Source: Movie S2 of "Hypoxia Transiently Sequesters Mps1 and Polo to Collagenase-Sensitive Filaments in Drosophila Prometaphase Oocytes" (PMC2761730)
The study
The authors image the cell-cycle kinases Mps1 and Polo, tagged with GFP, in living Drosophila oocytes and embryos, and test how low oxygen and other treatments affect where these proteins are found.

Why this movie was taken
It is a test of heat stress compared with oxygen deprivation. One live stage 13 oocyte from flies homozygous for a GFP-polo transgene, in halocarbon oil under an oxygen-permeable membrane, is filmed on a Zeiss LSM 510 confocal with the stage held at 37°C. Heating began 18 min before filming. Green is GFP-Polo; the grey background is probably transmitted light, but the paper does not say. Single panel. CO2 was turned on after the first frame (already labelled "Gas On", 0:00). Filming paused after 5:15 and resumed at 12:22, when the CO2 was turned off. The printed clock is min:s and ends at 19:52. No scale bar is visible; orientation is not stated. The round bright spots are not identified in the paper.

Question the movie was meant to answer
How is GFP-Polo distributed in a heated oocyte, and does that distribution change with the gas on or off?

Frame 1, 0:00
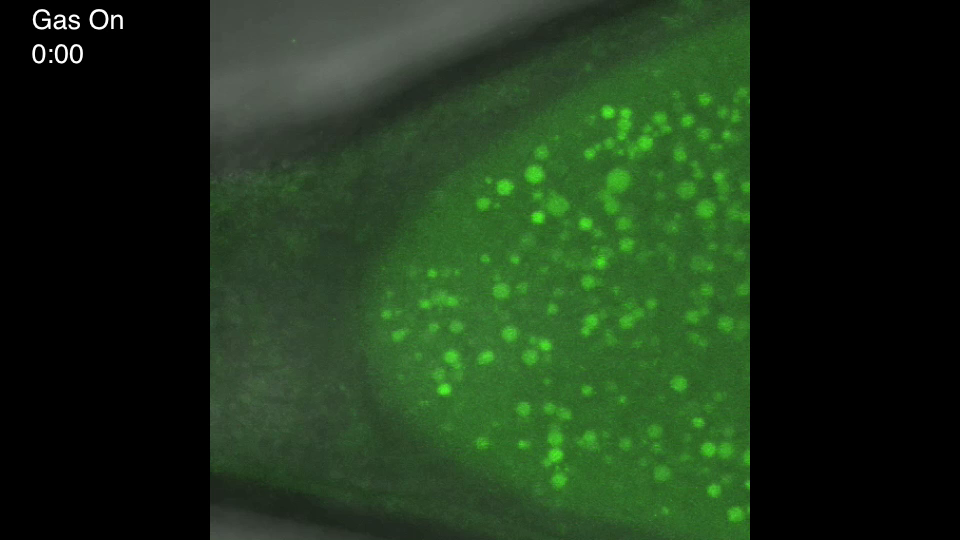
This is a nearly mature Drosophila egg cell, and at 37°C its Polo kinase still appears to be mostly a dispersed cytoplasmic pool. GFP-Polo fills the ooplasm as a smooth haze that stops at the curved edge of the oocyte, and I see no filaments or meshwork in it. The much dimmer material beyond that edge is probably follicle cells and eggshell, perhaps with nurse-cell remnants if this is the anterior end.

By stage 13, oocytes have typically broken down the nuclear envelope and begun assembling the first meiotic spindle. Polo is known from other work to act at kinetochores and spindles, while the large cytoplasm holds a maternal supply for early embryonic divisions. No spindle or chromosomes can be recognised here.

The round bright bodies vary in size and lie mainly inside a spot-poor peripheral layer. That suggests yolk spheres, whose autofluorescence could contribute, but Polo bound to storage granules or heat-induced aggregates cannot be excluded, especially without a frame from before heating.

CO2 will displace oxygen, limiting respiration and ATP supply, and may also acidify the cytoplasm. The test is whether that redistributes Polo in an already heated cell. Because gas starts after this frame, the pattern is the heat-only baseline, despite the "Gas On" label.

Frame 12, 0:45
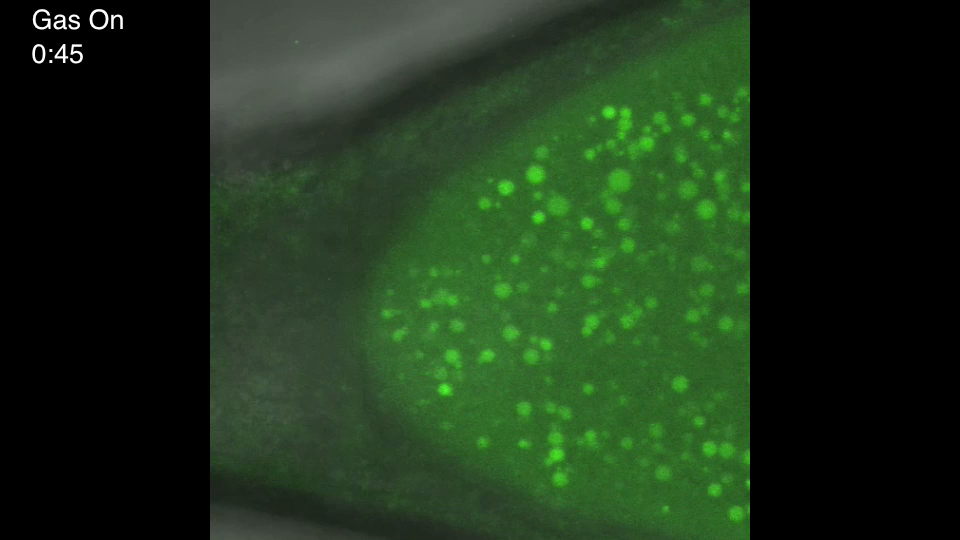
Polo stays dispersed through the ooplasm in the first 45 s after CO2 was turned on. The GFP-Polo haze is as smooth as before, with no new filaments, clusters or cortical enrichment, so the heated cell shows no visible early response. That does not yet show Polo is insensitive to the gas: CO2 must displace oxygen through the membrane and oil, and the oocyte must then use up its remaining oxygen and ATP. How far this has gone by now is unknown.

The round bodies keep their sizes and neighbours but already stand out about 10% less from the haze, and nearly all of them dim together. Bleaching of fluorescence trapped in them is the simplest reading, since the freely exchanging haze barely changes; a small focus change or slow release of Polo is not excluded. Their fixed arrangement also argues against vigorous ooplasmic streaming in this plane. Streaming is known to mix the cytoplasm during earlier stages, and here it has probably subsided with maturity, although heat could also have stopped it.

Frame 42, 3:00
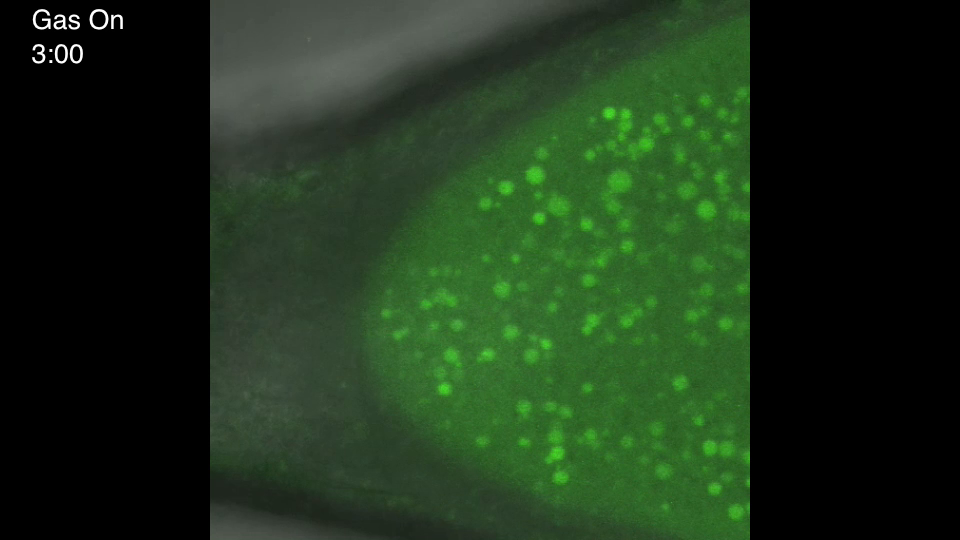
Polo has still not visibly redistributed more than two minutes into CO2. The clock has just turned to 3:00, but the view is still the scan taken at 2:15, and in it the GFP-Polo haze remains even through the ooplasm and up to the oocyte edge, without filaments or new foci. Any binding change the gas has caused is too small or too fine to see here. A longer exposure makes slow gas arrival a weaker explanation, but oxygen and ATP inside the cell are unmeasured. Heat may also have already changed Polo or its binding partners so that they cannot respond, which this oocyte alone cannot test.

The round bodies keep their neighbours and do not fuse, and they take up no visible Polo; instead they go on dimming, now about a quarter below their starting contrast, while the haze stays level. Bleaching of immobile fluorescence fits that better than any exchange with the pool. The ooplasm still shows no bulk flow, and the oocyte outline does not swell or collapse. The weak signal in the tissue outside the oocyte is also fainter, but bleaching or a small focus change could explain that, so I would not read it as Polo loss.

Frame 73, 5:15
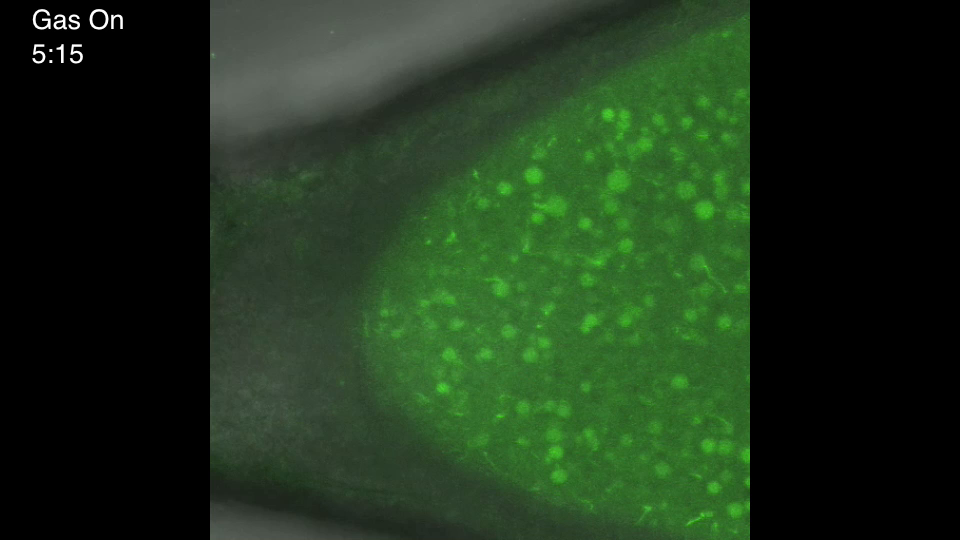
Polo has begun to move from the dispersed pool onto short, curved filaments, so this heated oocyte can still respond after all. The first very faint streaks of GFP-Polo appear in the scan taken at 3:00, having been absent at 2:15; they are clear by 3:45, then grow sharper and more numerous through 4:30 and 5:15. They strengthen in place and in parallel in the spot-poor peripheral layer and deeper among the round bodies, with no front sweeping in from the edge. The haze does not measurably fall, so only a small part of the Polo has been captured.

The lag suggests that oxygen or ATP had to fall past a threshold, after which Polo bound existing structures or co-assembled with partners. CO2 acidification could also contribute. Heat alone gave no filaments at the start, but delayed heat damage is not excluded until the gas is removed. The scattered pattern does not resemble a single meiotic spindle, and the filaments' composition is unknown.

The round bodies stay put but have lost over 40% of their contrast since the start. That loss began before any filament and does not speed up as filaments form, so bleaching is more likely than the bodies supplying the Polo, though some release cannot be excluded.

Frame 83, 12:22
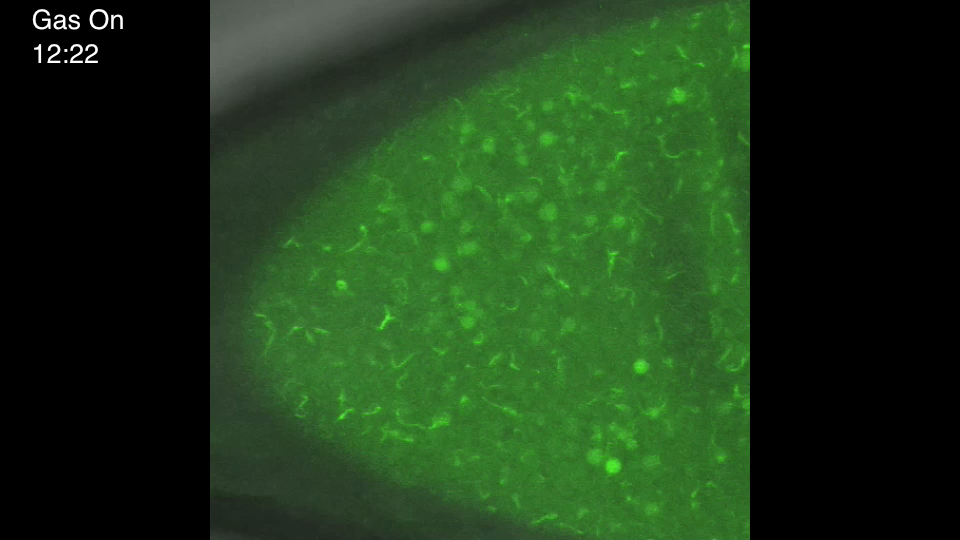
Polo has gone on assembling into filaments during the seven unfilmed minutes under CO2. Short, faint streaks at 5:15 have given way to many longer, sharper GFP-Polo filaments, some curved, hooked or Y-shaped, from the oocyte edge to the deep ooplasm. They remain scattered and randomly oriented, with no spindle-like pole or continuous network. The forks could be true branches, bundles or crossings. Much of the haze remains, so capture is still partial.

Probably, falling ATP or pH favours Polo binding to itself or to partners, and filaments then lengthen or join locally. Whether growth was steady or had already levelled off is hidden by the pause.

The oocyte edge and round bodies no longer match the earlier view, so the cell or focal plane has shifted; the wider ooplasm is not evidence of swelling, and filament counts compare only roughly. About 30 minutes of heat remains a possible contributor. CO2 goes off now, which tests whether the filaments need it.

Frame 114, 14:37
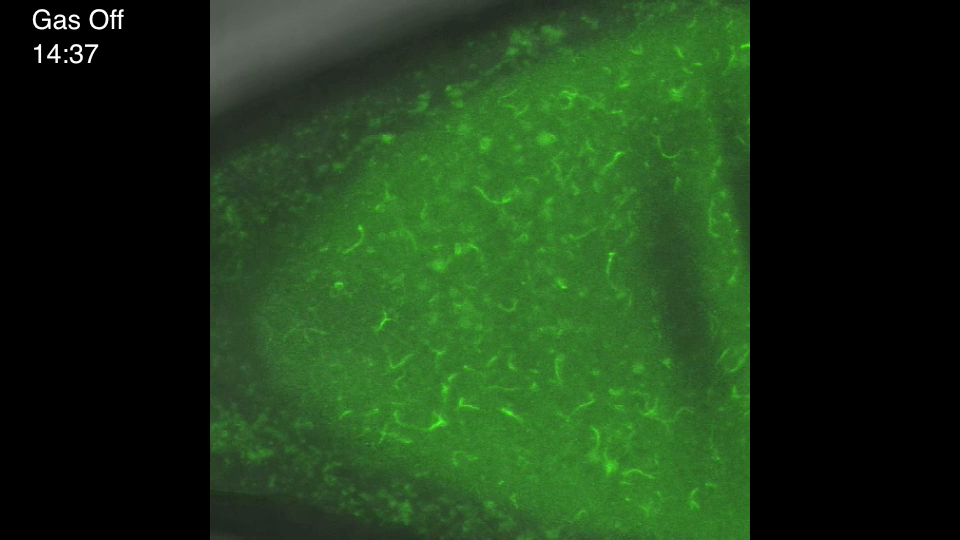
Most Polo filaments outlast the first two minutes after CO2 is turned off, so they do not collapse as soon as the gas stops. The Y-shaped filament and several hooked ones deep in the ooplasm keep their positions and shapes, and the dispersed haze persists around them. Oxygen must diffuse back in and ATP or pH must recover, so a lag is expected; stable filaments or continuing heat stress could also delay release.

Filaments at the oocyte tip and along its nearby edge fade in place by 13:52, while deeper ones stay sharp. Oxygen returning first at the surface could release Polo there. However, the round bodies dim, other filaments sharpen, and granules appear in the surrounding layer at about the same time, so a focal shift is at least as likely.

Those granules probably lie in follicle cells newly in focus. They could be autofluorescent, and Polo redistribution on reoxygenation cannot be assumed.

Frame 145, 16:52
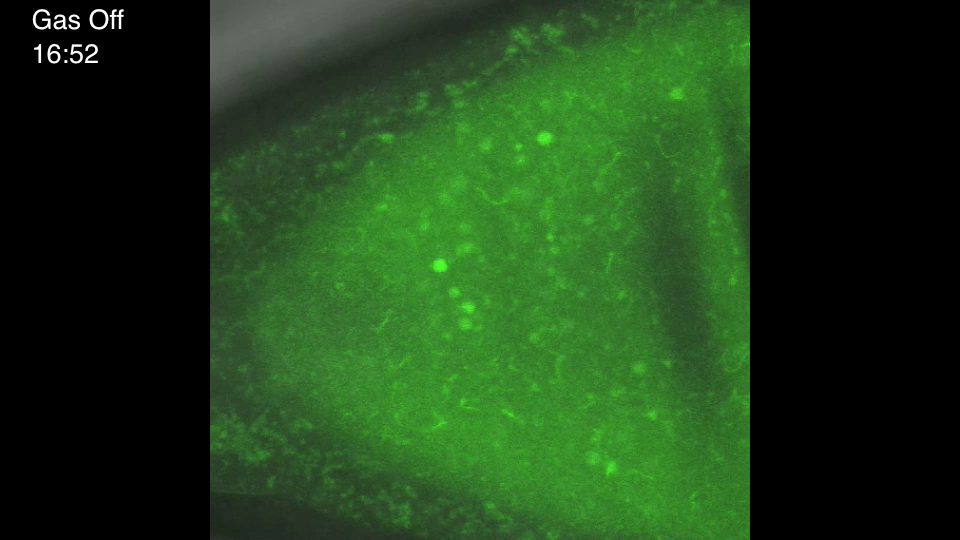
Polo is now leaving the filaments, and probably rejoining the dispersed pool, about four and a half minutes after CO2 was turned off. The filaments dim progressively where they lie, losing about half of their contrast since 14:37: the Y-shaped one is still clear at 15:22, weak by 16:07 and barely traceable at 16:52. Several keep a recognisable outline as they fade, suggesting Polo loss along their length rather than shortening from the ends alone, although a persisting scaffold cannot be seen directly.

The cell is still at 37°C, so heat alone does not maintain the filaments. Recovering oxygen and ATP, or rising pH, probably weakens Polo's binding. Filaments on both flanks and in the middle of the ooplasm fade over the same scans, with no wave moving inward, so the movie gives no clear sign that release starts near the surface.

The surrounding haze brightens by about 8%, but that is far more than the thin filaments could supply, so it cannot be read as the released Polo. The haze rises while round bodies sharpen, one group at 15:22 and others by 16:07, mostly at sites where faint ones already lay. Refocusing is therefore likely and may exaggerate the filament loss; GFP brightening as pH recovers and Polo uptake by the bodies are possible but unproven.

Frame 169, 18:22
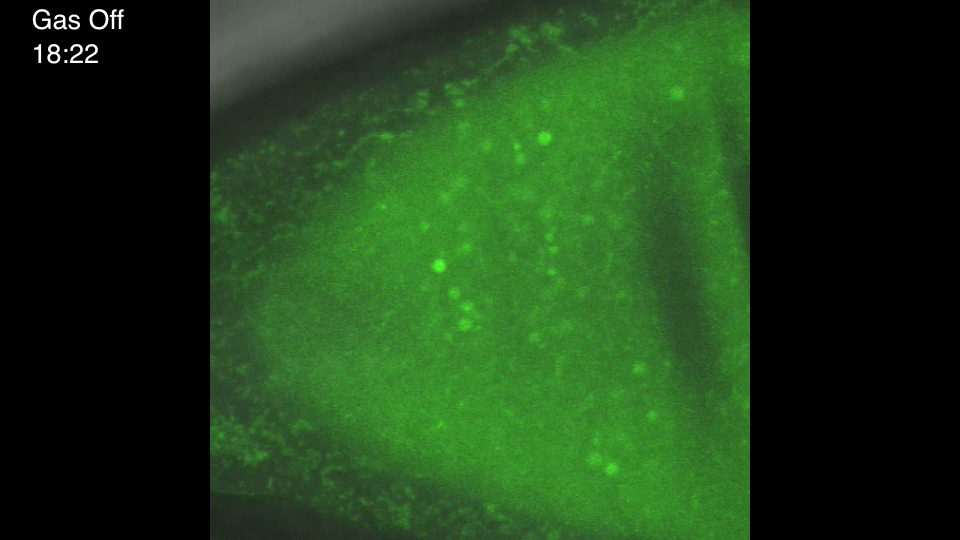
Polo has almost completely left the filaments, six minutes after CO2 was turned off, and the ooplasm is nearly back to the smooth GFP-Polo haze it had before the gas. The filaments keep dimming in place, the long curved one deep in the ooplasm fading into the haze, until only a few faint streaks remain. They do not visibly break up or drift away, so Polo probably detaches, or the filaments dissolve, locally along their length.

The round bodies stay equally sharp in the same positions, so refocusing cannot explain this loss, and the undimmed haze argues against bleaching. Nor do those bodies brighten as filaments disappear, making Polo uptake by them less likely.

The oocyte has now been heated for about 36 minutes, so accumulated heat damage is a poor explanation for the filaments. Their reversal fits recovering oxygen and ATP, though rising pH remains possible. The granules in the surrounding layer persist and so do not follow the filaments' behaviour.

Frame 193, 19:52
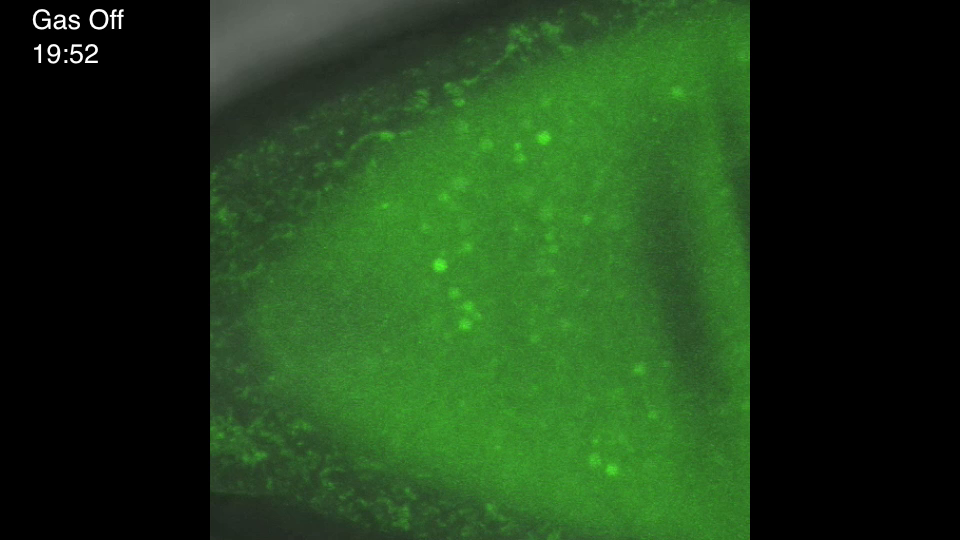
Polo has completed its return to the dispersed pool seven and a half minutes after CO2 was turned off. The last faint GFP-Polo streaks in the deep ooplasm fade where they lie, most by 19:07, leaving a smooth haze with at most one or two barely visible traces. No new foci or cortical enrichment appear, so Polo is not visibly passing into another structure. The round bodies keep their places without a matching gain in brightness, and the curved strands and granules outside the oocyte persist, so neither follows the filament cycle.

The oocyte has now spent about 38 minutes at 37°C, yet Polo looks much as it did before the gas. Heat alone therefore neither produces nor sustains these filaments here, and the heated cell can still assemble and clear them. Oxygen loss with falling ATP is the probable trigger, but CO2 acidification is not separated from it. Whether an unlabelled scaffold remains, or the released kinase is active, cannot be seen.

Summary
The mature oocyte stores Polo kinase as a dispersed cytoplasmic pool, and a reversible stress response moves a small part of it onto filaments. After 18 minutes at 37°C (0:00), GFP-Polo formed a smooth haze among round bodies that are probably yolk. It stayed that way through 2:15 of CO2. The first very faint filaments appeared at 3:00, were clear by 3:45 and sharpened in place through 5:15. By 12:22, after the filming gap, many curved, hooked and forked filaments lay scattered through the ooplasm, although much Polo remained dispersed. With CO2 off, most filaments persisted to 14:37, faded where they lay by 16:52 and were almost gone at 18:22. The haze was smooth again by 19:52.

CO2 probably displaced oxygen and lowered ATP until Polo bound partners or a scaffold, and recovering respiration then released it. Acidification by CO2 is an alternative; in starved yeast, acidification makes glutamine synthetase assemble into reversible, inactive filaments (PMC4011332). Because most Polo stayed dispersed, filaments alone would hold back little kinase activity unless they take a particular fraction, and this movie measures neither activity nor meiotic progress.

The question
In the heated oocyte, GFP-Polo is dispersed, and its distribution does change with the gas: it joins filaments under CO2 and leaves them afterwards. The movie answers this clearly for one oocyte. Scans from 0:00 to 2:15 show no filaments with heat alone or early gas; 3:00 to 12:22 show assembly; 15:22 to 19:52 show loss while heating continued. Heat alone was therefore not sufficient here, nor did it keep the filaments in place. The movie answers only partly for mechanism: there is no unheated oocyte and no other gas, so it cannot separate hypoxia from acidification. The view shifted during the pause, so filament amounts compare only roughly.

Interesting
First, Polo responded late in both directions: filaments appeared between 2:15 and 3:00 of CO2, and were half faded about four minutes after it was turned off. In the paper's GFP-Mps1 oocyte the first filaments took about eight minutes, but protein and set-up differ, so heat cannot be credited with the speed. The lag could reflect gas exchange, an ATP threshold or slow unbinding. I am confident of the delays but not their cause. Imaging oxygen, ATP and pH sensors alongside Polo, with nitrogen replacing CO2, would distinguish these.

Second, filaments faded in place with recognisable outlines (15:22 to 18:22), so Polo may leave a lasting scaffold. I am fairly sure of the fading, unsure of the scaffold. In the GFP-Mps1 oocyte a second round of filaments overlapped the first round's sites slightly more than chance, but most did not match. A second CO2 pulse on GFP-Polo would test this directly; photobleaching would test exchange, and tubulin, actin and membrane labels would test composition.

Third, granules and curved strands became visible outside the oocyte by 13:52 and persisted while oocyte filaments vanished. They could be a different Polo response in follicle cells, but refocusing and autofluorescence are at least as likely. Z-stacks and oocytes without GFP would tell.

